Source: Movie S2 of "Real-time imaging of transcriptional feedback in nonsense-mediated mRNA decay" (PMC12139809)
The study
The authors image transcription live in human U2OS cells carrying an inducible β-globin reporter at a single genomic site, to study the relationship between transcription and nonsense-mediated mRNA decay, which destroys mRNAs with a premature termination codon (PTC).

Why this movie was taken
It shows the WP construct; Movie S1 shows the control with two wild-type genes. One bidirectional promoter, switched on with ponasterone A, drives wild-type β-globin tagged with MS2 stem loops (green, bound by stdMCP-stdGFP) and PTC-containing β-globin tagged with PP7 stem loops (red, bound by stdPCP-stdmScarlet). The unbound coat proteins also give diffuse signal. Single panel, colours merged. Imaged every 2 min; the printed clock runs 00:00 to 24:00, read as hours:minutes. No scale bar given.

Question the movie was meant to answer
How do the green and red signals at the reporter's transcription site behave over time after induction, and do they differ from each other?

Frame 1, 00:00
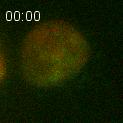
The reporter locus in this U2OS nucleus shows no clear sign of transcription yet. Both coat proteins, stdMCP-stdGFP and stdPCP-stdmScarlet, are spread diffusely through a rounded nucleus. The surrounding cytoplasm is nearly dark, so the unbound pool is largely nuclear, probably because the proteins carry nuclear localization signals. Faint uneven patches, such as an MCP-rich one near one nuclear edge, are too broad and weak to call a transcription site. A second cell, probably another nucleus, just enters the field.

Ponasterone A should activate the bidirectional promoter, sending RNA polymerase II outward in both directions. One arm makes wild-type β-globin RNA with MS2 loops, the other PTC-containing RNA with PP7 loops. As loops emerge from each polymerase, coat proteins bind them, so many nascent RNAs on one gene concentrate fluorescence into a single spot. Spot brightness therefore reports RNA held at the gene, which depends on initiation, elongation and release together.

Nonsense-mediated decay classically acts on translated mRNA in the cytoplasm, so a PTC need not be expected to alter the gene's own output. Because the two arms share a promoter, locus and inducer, the wild-type arm serves as an internal reference: a lasting difference between MCP and PCP signals would point to the PTC allele, provided the MS2/PP7 labels behave alike in the two-wild-type control.

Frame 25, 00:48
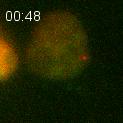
The reporter locus has switched on: PCP now gathers into a compact spot at the nuclear edge, where nascent PP7-tagged, PTC-containing RNA is probably being made. A faint PCP focus is already there by 00:08, stays weak through 00:24, then strengthens from about 00:32 and is prominent at 00:40 and 00:48. Its persistence at nearly the same place in the nucleus fits a chromosomal gene rather than drifting RNA. The slow build-up suggests that more polymerases load as ponasterone A activates the promoter, although slower RNA release would also brighten the spot.

The wild-type arm shows no distinct MCP spot. The pale core at 00:48 may include some MCP, but the merge cannot settle this. Early PCP dominance could reflect unequal firing of the two arms, or simply different label brightness and MCP background, so it is not yet evidence of a PTC effect.

The neighbouring nucleus moves further into view, with much more coat protein but no resolvable spot.

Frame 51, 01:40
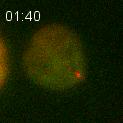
The PTC arm stays active but its output is uneven: the PCP spot is clear through 01:00, almost disappears into the nuclear background at 01:04, is back by 01:08, dims again at 01:28, and by 01:40 is the strongest so far. Each dip lasts only a frame or two, so a real loss of nascent RNA would have to clear and reload within minutes. A gene a few kilobases long typically clears its nascent RNA on that scale, so pauses in initiation could produce these dips, as in the transcriptional bursting known from other genes. The locus moving briefly out of focus would look the same, and dips this short cannot separate the two.

The spot stays near the same nuclear margin while the nucleus shifts and changes outline, which strengthens its identification as a chromosomal locus. It looks elongated at 01:20, perhaps from locus movement or RNA just leaving the gene.

The wild-type arm still shows no separate MCP spot. The more orange core at times may contain some MCP, or just PCP over diffuse MCP, so PCP dominance persists without yet implicating the PTC.

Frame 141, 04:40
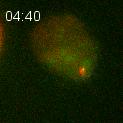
The wild-type arm switches on: an MCP focus first stands out at the edge of the PCP spot at 04:20 and is seen again from 04:28 through 04:40, after more than four hours in which MCP at the locus was barely distinguishable from the nuclear background. MS2-tagged wild-type RNA is therefore probably accumulating beside the PTC-containing RNA, for some 20 minutes so far rather than in a single flash. The MCP label is not inherently slow to report: in the two-wild-type control it marks its locus within about ten minutes and outshines PCP for more than an hour, although one cell of each construct cannot establish a rule. MCP sits toward one side of the PCP spot, whereas the two labels coincide in the control, so a fixed channel offset is unlikely; locus movement between exposures, or PTC-containing RNA reaching beyond the gene, would explain it better.

The PTC arm has stayed on and built up. PCP climbs and broadens to a plateau by about 02:20, is weaker and stretched around 03:12, and extends a side lobe at 03:48 to 03:56. RNA is evidently replenished for hours, with fluctuating load or focus, while the locus stays near the margin as the nucleus changes shape.

So far PCP leads and MCP lags, opposite to a simple expectation that a PTC silences its own gene.

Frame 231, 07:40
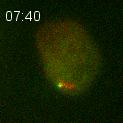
The locus now resolves into two compartments: a compact focus carrying MCP with some PCP, and a PCP-rich body beside it. The focus nearly vanishes at 05:04 and 05:08, then returns at 05:12, so the wild-type arm probably pauses briefly or its signal drops out of focus. From 05:36 the focus moves to the body's edge and then clear of it. It is probably the transcription site, and MCP leads there from 07:16 to 07:24, with both labels strong again by 07:32, so wild-type output is more than a single brief burst.

The body is largest and brightest until about 06:00. It then dims without shrinking, and from about 07:12 stretches along the nuclear margin into a tail that persists to 07:40. Its size suggests PTC-containing RNA that has left the gene but lingers nearby, though label-driven clustering of PP7 RNA or PCP could produce it too.

The focus changes sides of the body between 05:12 and 06:08, and their separation grows, so fixed channel misalignment cannot explain the offset.

My earlier reading of the whole PCP spot as nascent RNA therefore probably overstated PTC-arm transcription. In the shared focus the arms look more balanced, and the PCP excess mostly lies beside it.

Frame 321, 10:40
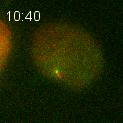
The PCP-rich body beside the gene first brightens and then loses most of its material, while the transcription site persists. From about 08:12 the body is a bright rod pointing away from the gene, and it stays strong to 09:12. It drops abruptly by 09:24 to 09:32, rebounds for a few minutes at 09:44 to 09:48, and by 10:04 only a small, dim remnant adjoins the focus, roughly half the body's earlier extent, which lasts to 10:40. PTC-containing RNA is probably dispersing or being degraded faster than the gene replenishes it, though unbinding of PCP could also dim it. Bleaching is unlikely, because diffuse PCP in the nucleus does not fall, and the gene stays a sharp focus, so defocus of the whole locus is unlikely too.

MCP at the gene all but disappears at 08:36 and is weak to 08:44 as gene and body overlap. It is conspicuous again by 09:04 and through 10:40, usually mixed with PCP, so the wild-type arm probably fires repeatedly. The early PCP dominance is thus fading, but how much reflects lower PTC-arm transcription remains unclear, since much of that excess lay in the body.

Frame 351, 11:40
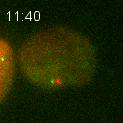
The PCP-rich body begins to refill, so its shrinkage by 10:40 was not lasting clearance. It stays small and dim to 11:20, flickers brighter at 11:28, dims at 11:36 and is compact and bright at 11:40, next to the focus but clearly separate. Its extent is still well short of the body seen around 09:00, so the recovery is only partial. PTC-containing RNA is probably collecting there again faster than it leaves, although PCP clustering or a return to focus could also brighten it.

At the transcription site, MCP and PCP overlap through 11:08, the focus is barely distinct at 11:12, and it returns by 11:20. That gap fits a pause in transcription or a brief loss of focus. The returning focus is dominated by MCP at 11:28 and paler at 11:40, so the wild-type arm is active while nascent PTC RNA looks relatively scarce at the gene.

The neighbouring nucleus now shows its own locus, seen intermittently from 10:48 and brightest at 11:40. MCP and PCP coincide there, which argues that the offset in the first nucleus is real. No PCP body is visible there, so such a body may not be needed for both arms to fire.

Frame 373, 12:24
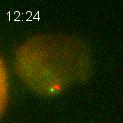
The wild-type arm looks like the steadier of the two over this half hour: MCP marks the transcription site at every time sampled, while PCP at the same focus comes and goes. The two labels are well mixed at 11:48 and 11:52, MCP stands almost alone at 12:00, PCP returns by 12:08, and MCP leads again at 12:12 and 12:16. The PTC scarcity I noted at 11:40 was therefore transient. Two arms sharing a promoter could load polymerase in partly independent bursts. However, PCP at the focus is highest when the body touches it and lowest when the two stand apart, so light spilling over from the body probably makes much of this change.

The PCP-rich body is weak at 11:48 and bright at 11:56 to 12:00. It stretches at 12:04, smears out and dims at 12:08 to 12:12, then returns larger and brighter by 12:24. The refilling therefore holds and grows, with a brief interruption. The body is strong at 12:00, when the gene carries little PCP, so its brightness is a poor readout of current PTC-arm transcription. Body and gene stay adjacent as the nucleus shifts, which suggests retention near the locus.

The neighbour's spot fades as that nucleus leaves the field, so its loss cannot be read as shutdown.

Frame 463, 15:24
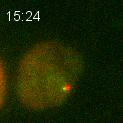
The PCP-rich body stays strong for three hours but changes form, from a stretched rod to a smaller, denser ball. It is elongated from about 12:56 to 13:48 and rounded from 13:52. By 15:00 it covers roughly a third less area than at 13:00 while its peak is brighter. PTC-containing RNA is probably being compacted rather than simply added or lost, although a rod turning end-on would look similar. Supply probably balances loss, or the RNA turns over slowly once held there; brightness alone cannot separate these.

Beside the body, the transcription site carries both labels more evenly than the MCP-led focus at 12:24. It is dim at 13:20 to 13:28, recovers, then from about 14:20 lies over the body as a pale core or a small bump. MCP there weakens from about 14:40 and is nearly absent at 15:16, before a focus with MCP and PCP mixed re-emerges at 15:20 to 15:24. The wild-type arm therefore probably lapses and resumes, unless the focus moved out of plane. PCP spilling over from the body makes the PTC arm hard to judge. This weakens my reading of the wild-type arm as steadier.

The pair stays together at the nuclear margin as the nucleus turns or reshapes, supporting local retention near the gene.

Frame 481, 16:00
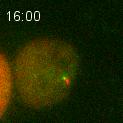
Both arms of the reporter still appear active at 16:00, but their balance at the gene shifts within minutes. The transcription site carries MCP and PCP together through 15:36, looks MCP-led and clearly separate from the PCP-rich body at 15:44, is small at 15:52, and has a mixed core with an MCP-rich flank at 16:00. The wild-type arm therefore has nascent RNA throughout the times sampled, while the PTC arm's share probably dips and recovers. That fits partly independent bursts, although movement between exposures could produce the MCP-rich flank.

The PCP body persists but loses its compact shape: it stretches away from the gene at 15:48, partly rounds up at 15:52, then is a dimmer wedge at 16:00. Retained PTC-containing RNA is probably being deformed or partly released, but earlier recoveries from this state argue against calling it clearance, and defocus could dim it too.

The gene swings around the body yet stays adjacent, suggesting a flexible association rather than a rigid one.

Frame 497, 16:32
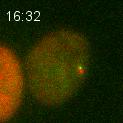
The PCP-rich body regains a compact shape within about half an hour, but only part of its load. It is still a dim wedge at 16:08, rounder by 16:16, brightest and somewhat angular at 16:24, and small and already dimmer by 16:32. Through this interval it stays well below its extent at 13:00, so the loss of PCP that began around 15:48 has paused rather than fully reversed. Retained PTC-containing RNA probably behaves as a deformable, cohesive cluster near the gene, although rotation or refocusing of a lopsided cluster could look similar.

At the transcription site, MCP leads at 16:08, the focus partly merges with the body as a pale core at 16:16, and a bright focus carrying both labels stands out at 16:24 and 16:32. Both arms are therefore probably still loaded with nascent RNA. The PTC arm's share seems to recover after 16:08, but PCP at the focus is highest at 16:16 to 16:20, when body and gene overlap, so spillover could account for much of that.

The pair stays together as the nucleus shifts and elongates. The partly visible neighbour shows no resolvable locus.

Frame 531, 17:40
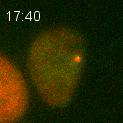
The transcription site stays active while the PCP-rich body beside it runs down and recovers. MCP leads at the gene at 16:44 and 16:56, and at 17:04 and 17:20 to 17:28 PCP joins it in a mixed, pale to yellow focus. The wild-type arm therefore carries nascent RNA throughout, and the PTC arm probably does too: at 17:04 the gene holds as much PCP as the dim body, so spillover cannot account for it.

The body is dim for about 40 minutes, from 16:40 to 17:20, and at 17:04 and 17:20 the gene is the brightest PCP source. PCP then climbs to nearly twice its low by 17:40. Because the gene stays sharp during the dim phase, defocus of the whole locus is unlikely. Retained PTC-containing RNA probably drained and was then replenished within roughly 20 minutes, perhaps fed by renewed PTC-arm firing, although the body alone tilting through focus could contribute.

At 17:40 body and gene largely merge, with the mixed signal toward the nuclear margin and a PCP tail pointing inward, so PTC-arm output at the gene cannot be judged separately. The nucleus narrows at one end without separating the pair.

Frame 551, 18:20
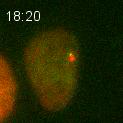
The PCP-rich body and the transcription site separate again after their merger at 17:40, and both persist to 18:20. From 17:44 to 17:48 they still overlap as one bright spot with MCP toward one edge; the body then emerges as a distinct mass by 17:56 and grows larger, staying rounded and strong from 18:00. PCP at the locus stays high throughout, so the replenishment seen by 17:40 has held. PTC-containing RNA is probably still gathering beside the gene, though the body turning to present a broader face could enlarge it too.

At the gene, MCP brightens at 17:56, and the focus then sits as a small cap on the body, most distinct at 18:08 and mixed with PCP at 18:16 and 18:20. The wild-type arm carries nascent RNA at every time sampled. PCP at the focus is lowest at 18:04 to 18:12, when the cap stands farthest from the body, and higher on either side, so changing spillover could explain the apparent dip in the PTC arm. Most PP7 signal still lies beside the gene, so total PCP brightness would overstate PTC-arm transcription.

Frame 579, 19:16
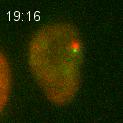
The gene crosses from one side of the PCP-rich body to the other, and the apparent balance of the two arms follows that crossing. The MCP focus caps one end of the body at 18:20, lies over it from about 18:32 to 18:48, and emerges at the opposite end by 18:56. While they overlap, the focus is bright with both labels and PCP peaks at or beside the MCP focus. The PTC arm may then be well loaded, but PCP from the overlapping body would look the same. As the gene pulls clear, MCP becomes more distinct: it leads slightly at 19:04 to 19:08, is mixed with PCP at 19:12, and dominates at 19:16.

The wild-type arm therefore holds nascent RNA throughout. The drop in PCP at the gene at 19:16 coincides with its clear separation from the body, so it is weak evidence that the PTC arm has slowed.

The body keeps the same peak brightness but covers more area by 19:16 than at 18:56, which could be PTC-containing RNA accumulating there, or simply the two structures no longer overlapping. The reversal of sides again rules out a fixed channel offset and fits flexible association, or the pair rotating together.

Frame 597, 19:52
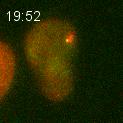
Both arms appear active again at the gene: PCP rejoins MCP at the transcription site by 19:20, giving a bright mixed focus four minutes after MCP stood nearly alone. A gene this short could refill with nascent RNA in about that time, but a small shift of the locus relative to the body, or between exposures, could also restore the overlap and is at least as likely. Both labels then persist at the gene. The focus has an MCP-rich flank at 19:28, MCP dips for one frame at 19:32, and the focus is small, standing off from the body, at 19:40. By 19:52 it is a pale core with more PCP, though it now touches the body and spillover could contribute.

The PCP-rich body stays strong and rounded to 19:40, then lengthens by 19:52. Its peak falls modestly as its area grows, so retained PTC-containing RNA is probably being stretched out, with no sign of net loss. The gene shifts toward the body's inward side as the nucleus narrows at its waist, and the two remain associated.

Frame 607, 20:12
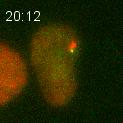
The transcription site pulls clear of the PCP-rich body, giving a cleaner view of the gene: at 20:12 it is a compact, bright focus that still carries both MCP and PCP. Spillover from the body is therefore a less likely source of all the PCP seen there at 19:52, and both arms probably hold nascent RNA. The focus is well mixed at 19:56, lies tight against the body at 20:00 to 20:08, and stands out again at 20:12. MCP there varies little over these 20 minutes, so the wild-type arm runs steadily, and the focus looks smaller at 20:00 and 20:08 mainly because the strong body adjoins it.

The body rounds up by 20:08, so its stretched state at 19:52 was again reversible, consistent with retained, cohesive PTC-containing RNA. The gene swings further around it yet stays adjacent.

The neighbouring nucleus moves closer with abundant PCP, but its uneven patches are too broad to call an active locus.

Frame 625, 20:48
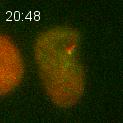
The transcription site stays loaded with both RNAs while the PCP-rich body beside it abruptly loses signal. The body is strong to 20:24, falls within eight minutes to a dim streak by 20:32, and stays so through 20:40, yet the gene remains a compact focus where MCP and PCP are about equally strong. With so little PCP next to it, spillover cannot account for much of the PTC signal at the gene, so both arms are probably transcribing. This is one of the clearest views of the gene on its own. MCP briefly leads at 20:44, when the PCP peak moves off the focus, and the labels are mixed again at 20:48.

Since the gene stays sharp, defocus of the whole locus is unlikely. Retained PTC-containing RNA may have been partly released, but the body alone could have tilted out of focus. From 20:44 it is brighter again but stretched and uneven, pointing away from the gene, so the loss was at least partly reversible.

The neighbouring nucleus shows only small, flickering PCP patches near its edge, not a convincing active locus.

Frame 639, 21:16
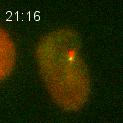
The wild-type arm surges: MCP at the transcription site brightens from 20:56 and by 21:08 reaches its highest level of the movie so far, then settles back by 21:12. Because diffuse nuclear MCP does not change, this is probably a burst of MS2-tagged RNA at the gene. MCP leads at 20:56 and again at 21:04 to 21:08, but at 21:00 the focus is fully mixed, and it is mixed again at 21:12 and 21:16. The PTC arm may therefore unload and reload within minutes. However, PCP at the gene is high when body and focus overlap, as at 21:00, and low when they stand apart, as at 21:04, so spillover or a small shift between exposures could produce most of this alternation.

The PCP-rich body dims at 20:56 and is bright and compact again by 21:04, when the gene carries little PCP. Its recovery is thus hard to credit to simultaneous PTC-arm loading; refocusing, re-compaction of retained RNA or delivery of transcripts released earlier fits better. By 21:16 the body tapers toward the gene, as RNA passing between them might look, though blur could produce that shape too.

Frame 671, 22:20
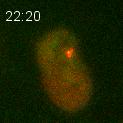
The wild-type arm loses about half of its signal at the gene as the transcription site folds back into the PCP-rich body. To 21:48 the gene is a bright focus at the body's end carrying both labels. MCP then drops by about half by 21:56 and stays low to 22:20, when only a pale-orange core remains inside the body, with PCP extending to either side. Diffuse nuclear MCP stays steady, so bleaching is unlikely, and because MCP is recorded in its own channel, overlying PCP can change the blended colour but not hide MCP. The wild-type arm has therefore probably reduced firing or released its transcripts, unless the gene has moved out of focus within or behind the body.

PCP at the gene rises over the same minutes, but the gene now overlaps the body, so renewed PTC-arm loading and spillover cannot be told apart. Similar low-MCP spells, such as the one around 14:40 to 15:16, were followed by recovery, so this is not yet shutdown.

The body becomes forked by 22:20, consistent with deformable retained RNA wrapping the gene or lying beside it. The neighbouring nucleus leaves the field.

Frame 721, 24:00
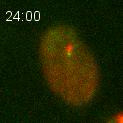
The wild-type arm recovers and is still active at the end of the movie. MCP stays low at 22:28, strengthens as the focus reaches the body's edge by 22:32 to 22:36, and by 22:40 stands clear and MCP-led at more than twice its low, so the dip around 22:20 was a temporary fall in output or focus rather than shutdown. It remains strong to about 22:56, then settles as a smaller cap that lasts to 24:00 with PCP mixed in at a similar level. Both arms probably keep firing at the gene, although spillover from the adjoining body could add PCP.

The body loses its forked shape and stays strong, alternating between rounded and elongated, while the gene swings around it as the nucleus fills out at its waist. PTC-containing RNA probably remains held beside the gene.

Over 24 hours, neither arm switches off lastingly. The clearest difference is the large, persistent PCP body. In the one two-wild-type control cell, MCP and PCP coincide in a compact spot for most of the day, which points toward the PTC. That control also grows a smaller PCP lobe beside its gene after about 19:30, so the PP7 label or PCP could contribute.

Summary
Ponasterone A activates a bidirectional promoter, and polymerases on its two arms make MS2-tagged wild-type and PP7-tagged PTC-containing β-globin RNA. MCP and PCP bind the loops, so a spot reports RNA held at the locus, which depends on initiation, elongation and release. At 00:00 both coat proteins are diffuse in the nucleus. A faint PCP focus appears by 00:08, is prominent by 00:40 and reaches a plateau by about 02:20; MCP first stands out at 04:20. From about 05:36 the locus resolves into a focus carrying both labels, probably the transcription site, and an adjoining PCP-rich body, probably PTC-containing RNA held near the gene. The body shrinks to a dim remnant by 10:04, regrows between 11:40 and 12:24, compacts by 15:00, runs low from about 16:00 to 17:20, collapses briefly at 20:32 to 20:40, and otherwise stays strong. The focus fluctuates, with short MCP losses (05:04 to 05:08, 08:36, 15:16) and a longer half-strength spell (21:56 to 22:28), each followed by recovery. At 24:00 an MCP-bearing cap still sits on a strong body, so the locus stays active for a day.

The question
The signals differ in two ways. PCP appears hours before MCP (00:08 against 04:20), and it spreads over about three times the area of MCP from 12:00 onward, because of a body with no MCP counterpart (18:08, 24:00). At the shared focus the arms look much closer. MCP and PCP there vary by similar amounts and rarely fall to background. When the body is nearly gone (17:04, 20:32 to 20:40) the two are about equally strong. Most apparent PCP dips at the focus (12:00, 19:16, 21:04) last only a frame or two and come when gene and body stand apart, so spillover explains much of the alternation. Neither arm shuts off lastingly.

The two-wild-type control cell behaves differently: MCP leads PCP over about the first two hours, and the labels then coincide in a compact spot of equal extent until about 19:30. This points to the PTC as a source of the body and argues against a slow MCP label. The control later grows a smaller PCP lobe beside its gene, so a label contribution remains. PCP's excess does not show higher PTC-arm transcription, because most of it lies beside the gene. One main cell per construct, a merged and compressed movie, and possible focus changes prevent a firm comparison.

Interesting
1. PTC-containing RNA may be retained beside its gene. The body lasts for hours, deforms and stays next to the moving focus. In other work, unspliced immunoglobulin-μ transcripts with nonsense codons were retained at their transcription site, dependent on UPF1 and SMG6, but β-globin precursors with a PTC accumulated at normal levels in HeLa cells (PMC3366927), so retention here would be notable. I am confident the body exists and only moderately confident it is PTC RNA, given the late PCP lobe in the control. RNA FISH against β-globin introns, exons and PP7, a label swap, UPF1 or SMG6 depletion, and FRAP would test this.

2. The arms may fire partly independently despite their shared promoter. MCP at the focus surges (20:56 to 21:08) and halves (21:48 to 21:56) while diffuse MCP stays constant. Evidence for separate PTC-arm bursts is weak, because PCP at the focus falls with distance from the body. Simultaneous two-channel z-stacks that exclude the body, cross-correlated across many cells, would test it.

3. The wild-type arm seems to start four hours after the PTC arm. The control shows that MCP can report within about ten minutes, so insensitivity is a poor explanation. However, counts of two wild-type transcripts from this promoter were equivalent in both directions, with similar results one hour after induction (PMC8664836). The lag may therefore be a property of this cell, and confidence that it reflects the PTC is low. Single-molecule FISH at fixed early times in both constructs would separate these.

